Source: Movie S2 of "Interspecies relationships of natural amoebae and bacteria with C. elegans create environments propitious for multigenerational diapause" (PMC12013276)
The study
The authors isolated four soil bacteria (Comamonas, Stenotrophomonas, Chryseobacterium, Rhodococcus) and an amoeba, Tetramitus, and study how they live together and with the nematode C. elegans. Tetramitus occurs as immobile cysts and as motile trophozoites.

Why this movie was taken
It belongs to time-lapse tests of amoebae given different bacterial lawns. Hundreds of cysts were put on nematode growth agar (NGM) 1–2 mm from a lawn's edge. Photos were taken every 30 s at 40× magnification; activity was measured from pixel changes between consecutive images. The file is a single greyscale view with no fluorescent marker, and no clock, scale bar or label is visible in the two frames checked. The lawn is probably the four-species ensemble, but the caption does not say; tests also used single species, E. coli OP50 and unseeded agar. Which side of the view is lawn and which is agar is not labelled. Many frames are repeated, so the real time per movie frame and total duration are unknown.

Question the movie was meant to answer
What, if anything, do the amoebae do over time near a bacterial lawn, and does the lawn or the surrounding surface change?

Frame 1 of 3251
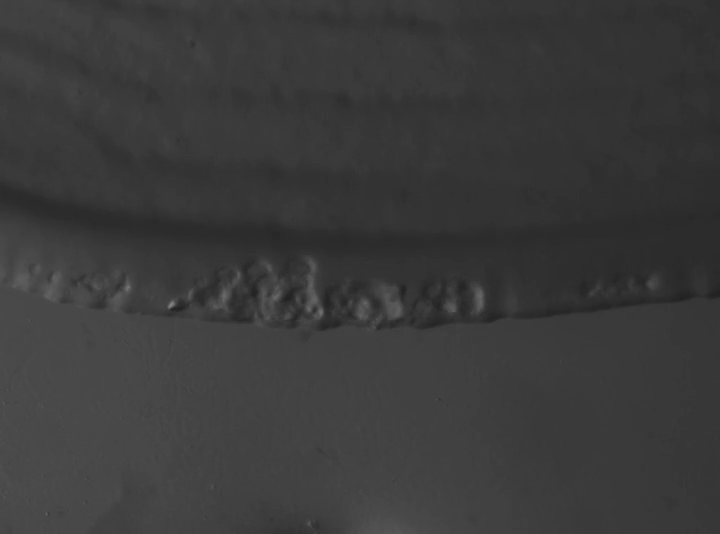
This is a predator–prey system on agar: a dense bacterial lawn beside a surface that Tetramitus must cross to feed. In amoebae of this kind, a cyst is a walled, dormant cell. Bacterial cues and moisture can prompt it to excyst as a trophozoite, which crawls by actin-driven protrusion, engulfs bacteria and divides, then may encyst again when food runs out. The experiment asks whether cysts left 1–2 mm from food wake, reach the lawn and consume it, and whether the lawn changes in return.

The lawn is probably the banded side with the thick, convex rim, since bacteria often pile up at a drop's drying edge and continue growing there; the smoother side would then be open agar. The lawn looks largely intact, with a continuous border and no broad cleared zone. Its rim is already uneven, though, with lumpy, ring-like clusters in several patches. These could be amoebae gathered at the food margin, early grazing pits, or simply bacterial aggregates and folds; relief contrast in one still cannot separate them. No individual cyst or trophozoite can be identified with confidence, and activity cannot be judged yet. Clusters that move or spread into the lawn would favour feeding amoebae, while fixed ones would favour bacterial texture or resting cysts.

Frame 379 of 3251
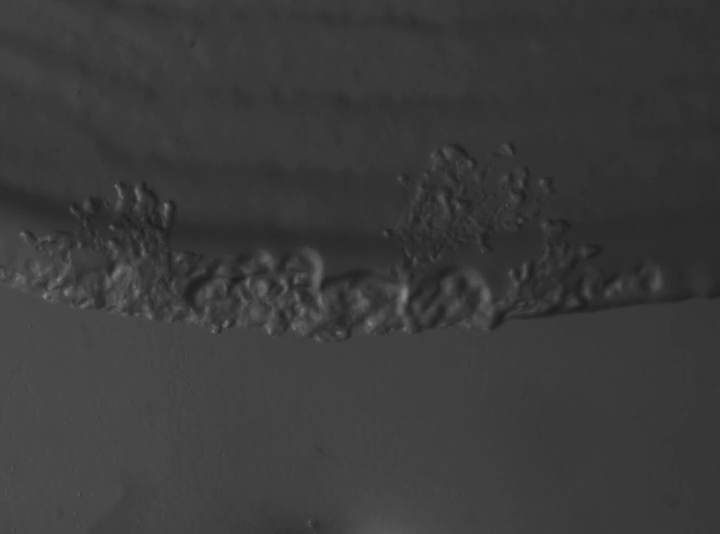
Tetramitus is now probably feeding its way into the lawn as active trophozoites. The original clusters churn from the start, so the rim was probably already occupied. A small group breaks out between two of them and advances inward as a compact knob, which splits into several lobes that fan out, with a few small groups running ahead. Meanwhile a pointed tip leaves one end of the clusters and creeps along the lawn's edge at a fairly steady pace, covering about a fifth of the visible rim; a second invasion rises in its wake. A shorter advance on the opposite flank seeds a third. This favours feeding amoebae, and the banded side as lawn: bacterial swarming would more likely move outward, yet the open agar stays essentially unchanged.

The lobes sit mainly at the fan's outer margin, where uneaten bacteria lie, with finer, roughened material behind. Trophozoites probably engulf bacteria at this margin and move on as food thins. The widening suggests division as well as recruitment from the rim, but no single division is resolved. Some arched rim folds barely move, so they may be deformed lawn rather than cells.

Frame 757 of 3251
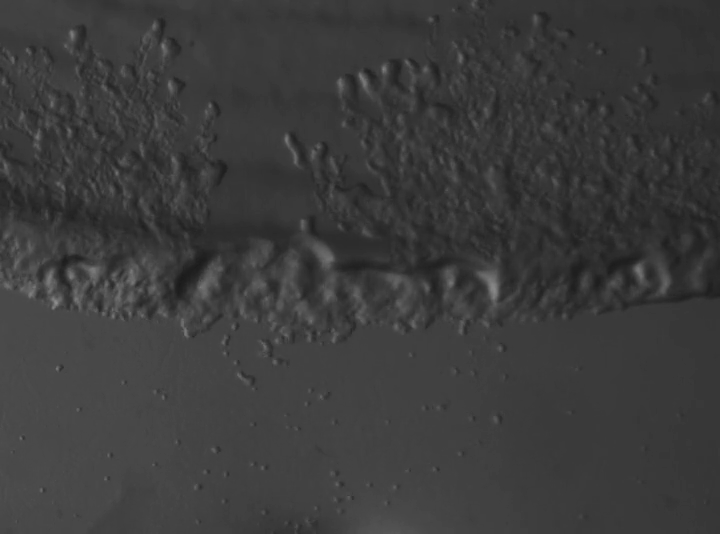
The amoebae are now probably working the lawn on two fronts: feeding populations push deeper while some cells leave across the bare agar. Both invasions advance fairly steadily and widen, and the larger one merges with its neighbour on the flank. The lawn's banding disappears behind their margins but persists in the untouched wedge between them, which fits bacteria being eaten or churned up. The leading lobes are several times wider than the isolated specks on the agar, so each is probably a group of trophozoites, perhaps with bacteria piled around them, rather than one cell.

Midway through the interval, specks begin to appear on the agar; they multiply and change arrangement, and short beaded files extend from the rim. These are probably individual amoebae dispersing as crowding rises or food thins locally, though cells arriving from elsewhere could contribute. This outward traffic weakens the earlier argument from direction alone, but scattered, shifting particles still suit amoebae better than a bacterial swarm. The rim's arches also flatten and deform, favouring lawn material being undermined.

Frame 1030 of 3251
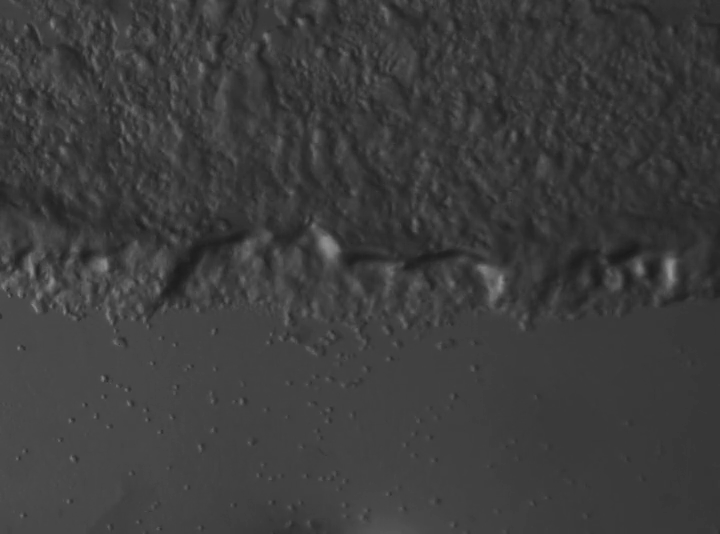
The amoebae have probably overrun all the lawn in view, joining their two invasions into one feeding population. The untouched wedge narrows from both flanks while new lobes push in near the rim, closing its base first. The last smooth lawn then closes deeper in, and roughened material covers the former gap. The large lobes disappear as the fronts meet, supporting the idea that they form where crowded trophozoites press against fresh bacteria. With that boundary gone, the cells probably spread out to graze what remains. Coarse ridges in the former wedge may be uneaten or pushed-up bacteria; roughness alone does not show that food is exhausted.

The rim stays in place, but its fold deepens into a crease reaching toward the agar, probably as cells loosen the thicker material. Outside it, short files lengthen, then give way to scattered specks, which become more numerous. This strengthens the case for amoebae dispersing from the rim, though division on the agar is not resolved.

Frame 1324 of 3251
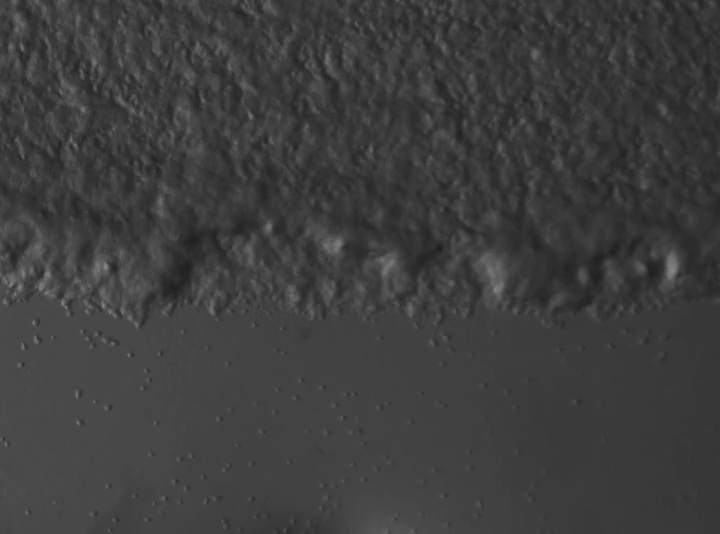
The amoebae have probably moved from invading the lawn to grazing throughout it. No advancing front re-forms. The coarse ridges left in the former wedge soon break down into the finer roughness around them, so the last conspicuous lawn structure there is probably being eaten or churned apart. The fine texture keeps rearranging, which favours a crowd of motile trophozoites over settled cysts. Small groups of rounded bodies, similar in size to the specks on the agar, come and go beside the rim's fold, as expected if individual amoebae work through thinner material.

The thick rim resists longer. Its folds hold their positions, then lose their sharp edges and break into shorter pieces, mostly late, probably as bacteria and matrix holding them are loosened; slight defocus may exaggerate this.

Outside, the clusters at the central rim disperse or rejoin it, while scattered specks keep changing arrangement without a clear rise in number. Dispersal has therefore probably levelled off, with cells perhaps moving both ways across the edge. The rim itself barely shifts, and encystment is not evident.

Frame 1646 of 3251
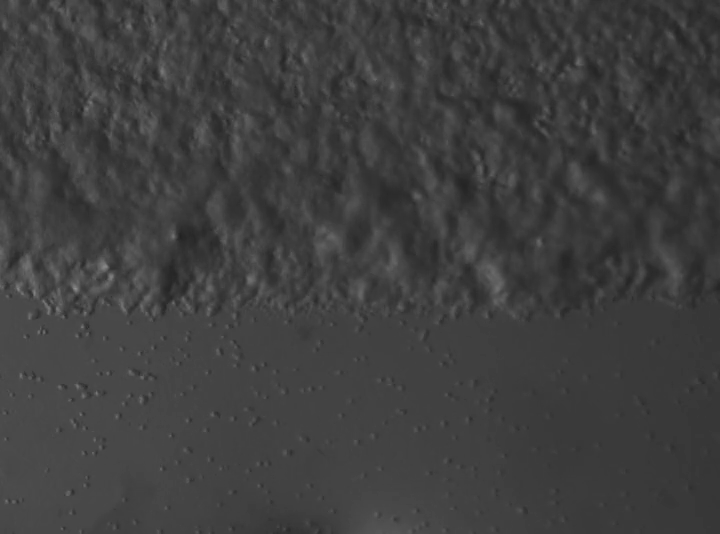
The amoebae are probably still dismantling the lawn from within, and its thick rim is now losing its separate structure. The arched folds flatten and break up gradually, and the inner boundary of the rim blends into the grazed interior. Only the crease and one or two mounds stay in place, probably the last thick bacterial material or matrix. Behind the rim, fine grain gives way to broader, softer mounds that keep rearranging. Amoebae may be crowding into layers there, or loosened bacteria may be heaping up; defocus over thicker material could add to this softness.

Traffic onto the agar continues in pulses. Short files project from the rim and then disappear, while specks become sparser and denser by turns, ending more numerous, especially near the rim beside the crease. The levelling-off suggested earlier was therefore probably temporary. The shifting specks still suit motile trophozoites, with no sign of widespread encystment, and the outer edge holds its position, so the lawn is reworked rather than visibly shrinking.

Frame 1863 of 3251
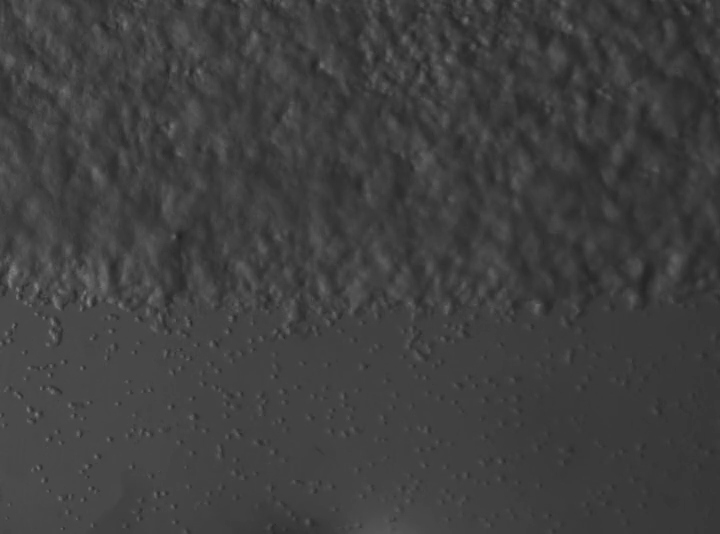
The amoebae are probably spilling out of the lawn in greater numbers while the last of its original structure gives way. Specks on the agar become about half as numerous again and spread along more of the edge, including the flank that was sparse before. Early in the interval most lie as singles. Later, small clumps and short files of touching bodies build up just outside the rim, making it ragged. Crowding or local food shortage would produce this, although cells pausing on their way back in could add to it.

Inside, patches of distinct rounded bodies appear and shift deep in the lawn, probably amoebae packed at the surface where less material covers them. The crease shallows late and has almost gone, and the last thick rim mound sinks into the general roughness. A small raised point at the crease's inner end stays fixed, so it is probably debris or leftover lawn rather than a travelling cell. Continued rearrangement still argues against widespread encystment.

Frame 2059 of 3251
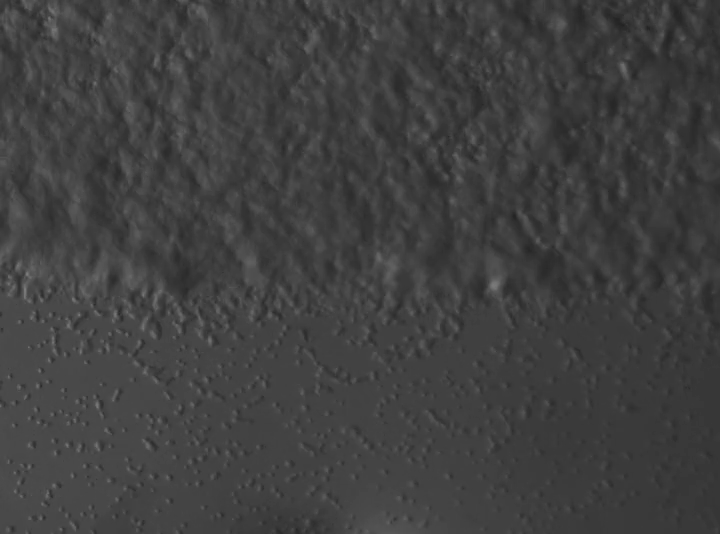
The amoebae are probably leaving the lawn faster than they return, so the sharp edge is giving way to a broad fringe of cells. Specks on the agar change little at first, then increase over the second half of the interval, including on the sparser flank. Clumps at the rim form and loosen repeatedly; by the end, loose groups and branching files reach well onto the agar, some curving around nearly empty patches. These are probably trophozoites moving in contact or following films of moisture or bacteria carried out on earlier cells. Food shortage or crowding could drive this, and division outside may contribute.

Inside, patches of distinct bodies keep appearing in new places, so the crowd is still motile and widespread encystment remains unlikely. A shaded slope recurs where the crease lay, so the layer still changes height there. The small raised point at its inner end remains through the first part, then is lost in the general roughness, so it was probably buried, shifted or broken up. A new rim mound, lasting through the final part, may be heaped cells or loosened matrix.

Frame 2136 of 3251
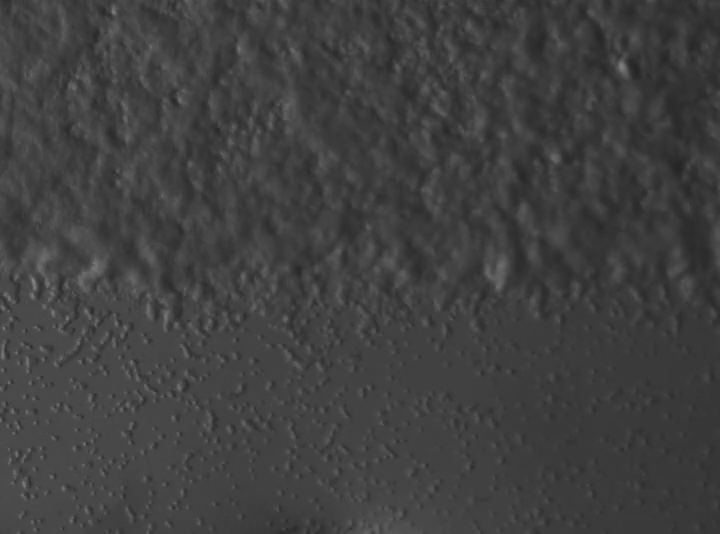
The amoebae are probably keeping the fringe in rapid turnover, with cells leaving and returning, rather than pushing a new front outward. Clumps persist along the rim, but the files beyond it, including those that curved around empty patches, break up and re-form elsewhere. Such short-lived files suit trophozoites in passing contact better than cells following fixed trails of moisture or bacteria, though brief films remain possible. Specks on the agar change arrangement and increase only modestly, so the net outflow inferred earlier has probably slowed.

Within the lawn, patches of rounded bodies still appear in new places, which argues for a mobile crowd and against widespread encystment. The slope where the crease lay, now the far side of a low heap, persists through most of the interval, then becomes indistinct late as small mounds rise in the rim beside it, probably as cells and loosened material shift. The earlier rim mound weakens and sharpens in nearly the same place, and one knot deep in the lawn barely moves; both may be anchored by leftover lawn material or debris.

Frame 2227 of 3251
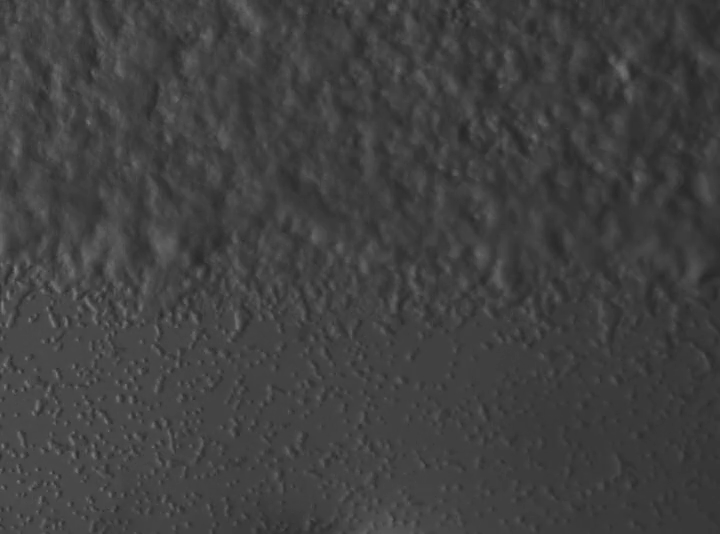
The amoebae are probably turning the lawn's edge into a broad, crowded feeding and transit zone. Distinct bodies now form an almost continuous band along the rim, reaching the flank that was sparser and blurring inward into the thicker material, as expected if trophozoites spread into a thinner layer there. Beyond it, specks rise by about a fifth, unevenly. Their pairs and short files keep changing arrangement, so exchange across the edge continues with a net outflow. Division may contribute but is not resolved.

In the rim, a heap beside the old crease sharpens during the first half, with a steep far side where the earlier slope had faded, then softens without disappearing. Crowded cells and loosened matrix are probably piling up there again. Deeper in, a short crack opens late and has mostly closed by the end, which suggests a soft, cohesive layer being strained by the moving crowd. Continued rearrangement still gives no sign of widespread encystment.

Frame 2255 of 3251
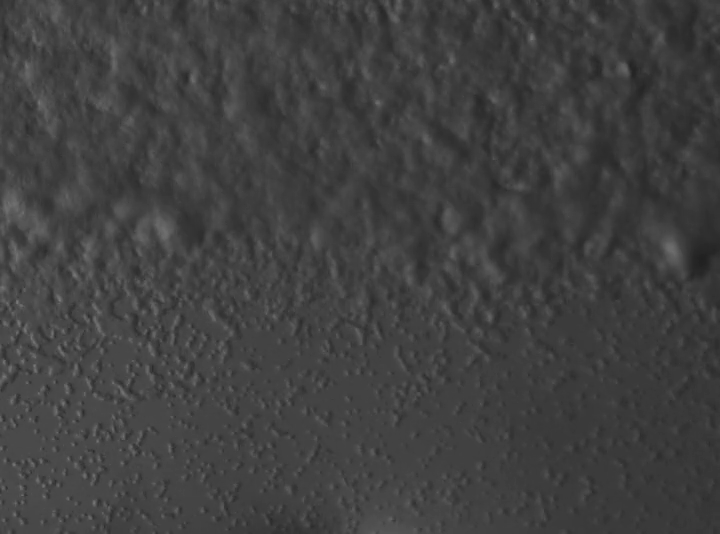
The amoebae are probably thinning the lawn's edge into a wider, looser layer while the thick material behind it heaps up. The band of distinct bodies broadens in both directions. Its inner side reaches into what was thick rim, especially on the flank with the old crease, and its outer side grows there into a dense mesh of touching cells and short files, mostly in the second half. Specks farther out change arrangement without a clear rise, so the mesh may hold cells leaving the lawn, cells returning to it, or both.

On the opposite flank, a new heap rises around mid-interval and its near and far faces steepen quickly; it then elongates slightly but stays almost in place. The mound near the old crease instead sharpens early and spreads into several softer ones. Heaping at two sites shows that the old crease is not needed for it: crowded cells and loosened matrix probably pile up or buckle wherever the thick layer meets the thinner fringe. Deeper in, texture keeps rearranging around the anchored knot, so most cells still appear motile.

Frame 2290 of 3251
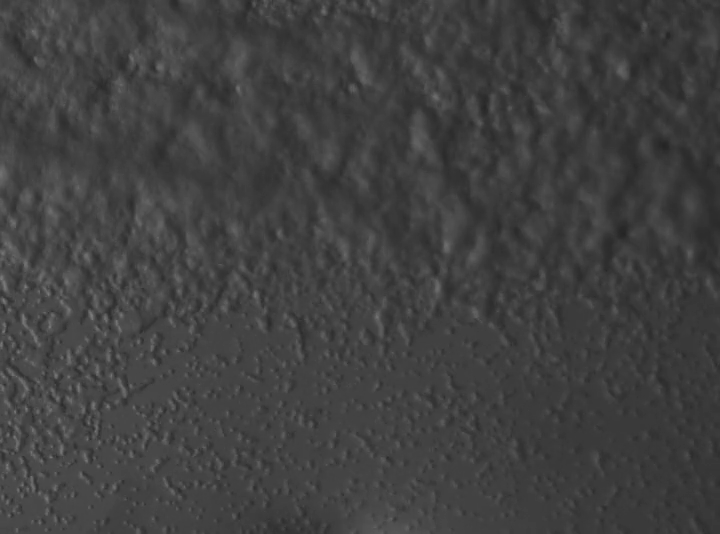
The amoebae are probably levelling the heaped rim, as the thick layer spreads into the thinner fringe. The heap on the flank opposite the old crease broadens early and fades progressively. The one near the crease stays distinct until past mid-interval, then goes more abruptly. Their different timing suggests local collapse as cells and loosened matrix shift, rather than one settling of the whole lawn. It also weakens the earlier idea that leftover material anchored the rim mounds, although the knot deeper in still recurs in place.

Where the crease-side mound stood, distinct bodies now reach farther into the former rim, and the outer mesh of touching cells extends farther over the agar, mostly late. Specks beyond it also become denser, so net outflow has probably resumed, perhaps helped by division. New elongated swellings appear deeper in the lawn by the end, so crowding there is probably being redistributed rather than relieved. The shifting files and texture still argue against widespread encystment.

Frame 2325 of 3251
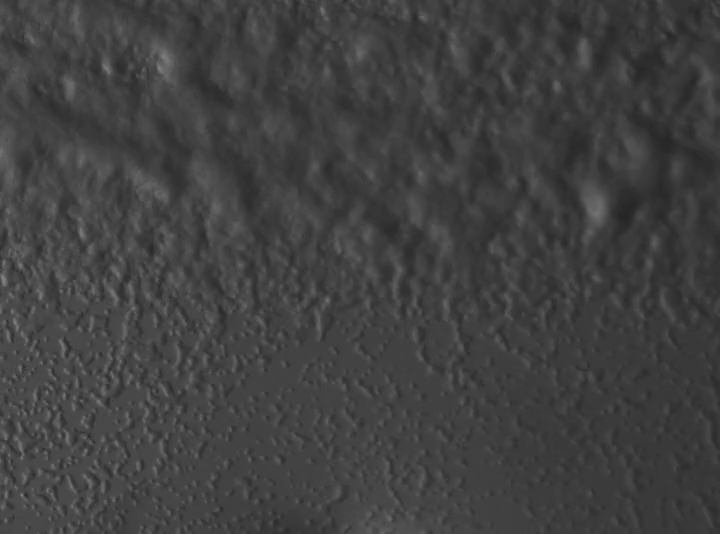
The amoebae are probably heaping the thick layer up again, so the levelling in the last note was only a pause. On the flank opposite the old crease, a heap rises well inward of the one that faded, about ten cell widths away. It begins as a faint elongated swelling, sharpens after mid-interval and then becomes more compact. On the crease side, an oblique furrow deepens behind the fringe, mostly in the second half, while the elongated swellings present at the start disappear. A soft sheet of cells and matrix, pushed unevenly by moving cells, would buckle and relax this way, although local fluid movement could contribute.

Outside, the mesh nearest the old crease loosens, while cells remain dense farther onto the agar. Longer, branching files appear along the central rim and opposite flank, so cells are probably spreading outward and sideways without a clear rise in total number. Distinct bodies gather again around the deep knot, and continued rearrangement gives no sign of widespread encystment.

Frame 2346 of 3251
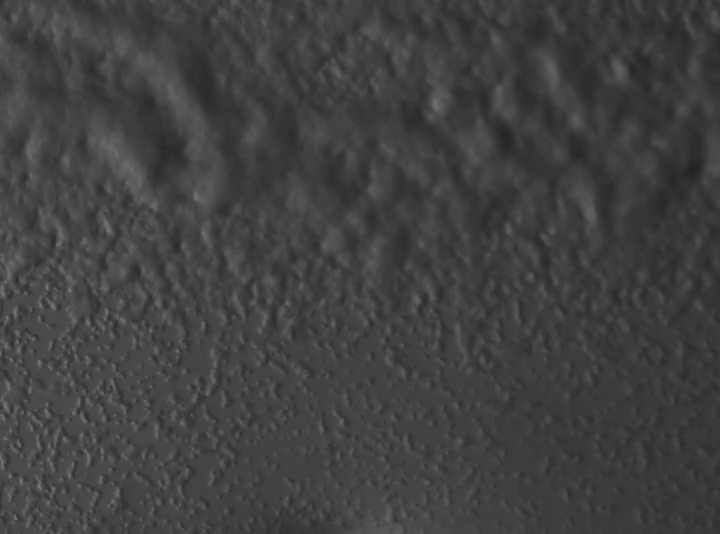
The amoebae are probably pushing the thick layer into larger folds on the side of the old crease while it relaxes on the opposite flank. There, a second ridge rises along the inner side of the furrow early on, then sharpens and lengthens. By the end two near-parallel ridges almost meet at their outer ends, enclosing a steeper trough. A cohesive sheet of cells and matrix compressed from the side would fold this way, though local swelling or fluid movement could contribute. The opposite mound fades over the same period, leaving a faint streak, so these heaps remain temporary.

The deep knot and the bodies around it are no longer distinguishable beside the new ridge. It may be buried, but the earlier idea of a firmly anchored object is now weaker. Another patch of distinct bodies appears deep in the central lawn.

Outside, the long branching files break into shorter groups, and cells fill some of the nearly empty agar beside the central rim. This suggests continued exchange with modest outward spread, and no sign of widespread encystment.

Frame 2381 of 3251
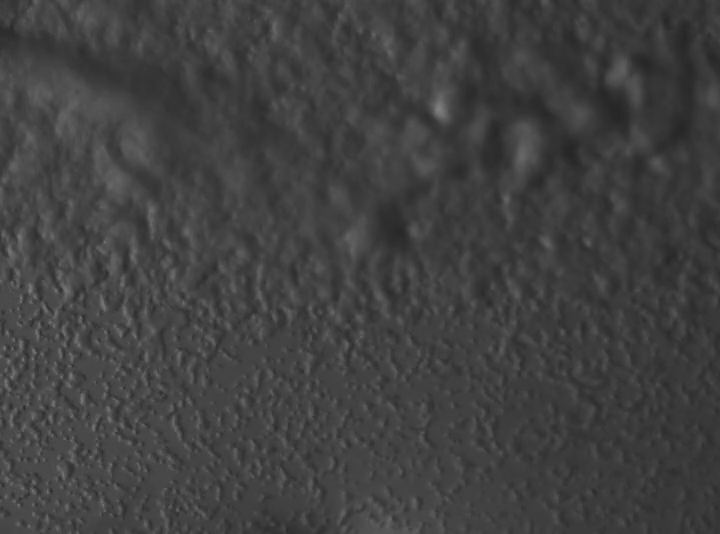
The amoebae are probably still shifting the soft layer of cells and matrix, and the strain has moved deeper and sideways rather than easing. On the side of the old crease, the trough sharpens briefly. The inner ridge then fades and the outer one shrinks to a compact mound that gradually dissolves. A long furrow forms deeper in meanwhile and persists, bordering a broad swelling where the paired ridges stood. The folds therefore spread into one wider heap rather than tightening; late on, a short groove reopens in it.

From mid-interval, a new heap with a steepening far side rises behind the central fringe, while coarse mounds sharpen in the lawn toward the opposite flank. Folding at several sites suits uneven crowding of a cohesive layer, though fluid movement remains possible.

Outside, cells and short files extend farther across the central agar, shrinking its empty patches, so modest net outflow continues, perhaps with division. Their changing arrangement still argues against widespread encystment.

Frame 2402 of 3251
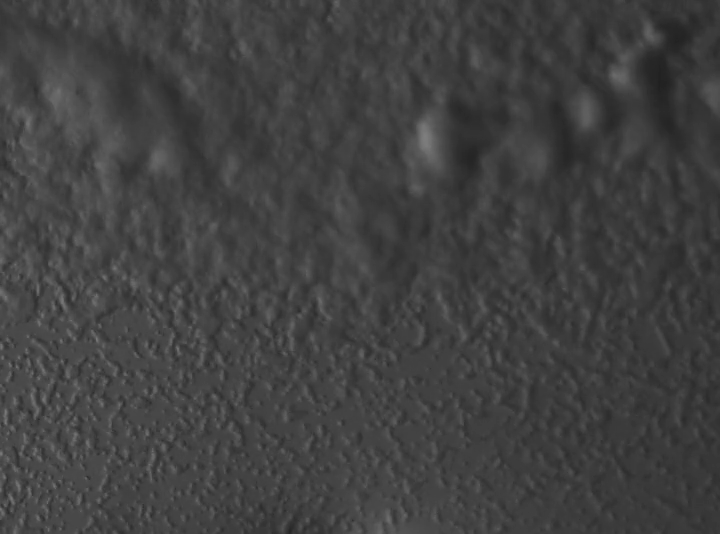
The amoebae are probably still deforming the soft layer of cells and matrix, with the strongest relief now on the flank opposite the old crease. Several small mounds there reorganise into fewer, steeper ones. A broad swelling gathers beside one of them, then sharpens after mid-interval into a tall heap with a steep far side, while its neighbour brightens early and flattens late. Farther along, another mound steepens. Cells and loosened matrix may be drawn together as neighbouring heaps merge or yield, but merging is not resolved and fluid movement could contribute.

Behind the central fringe, the heap fades progressively, so its earlier steady rise did not last. On the crease side, the short groove closes early and the long furrow softens, leaving a broad swelling with a compact knob at its outer end.

Outside, cells and short files keep rearranging, and small empty patches close and reopen near the rim. Exchange therefore continues without a clear new outward surge or sign of widespread encystment.

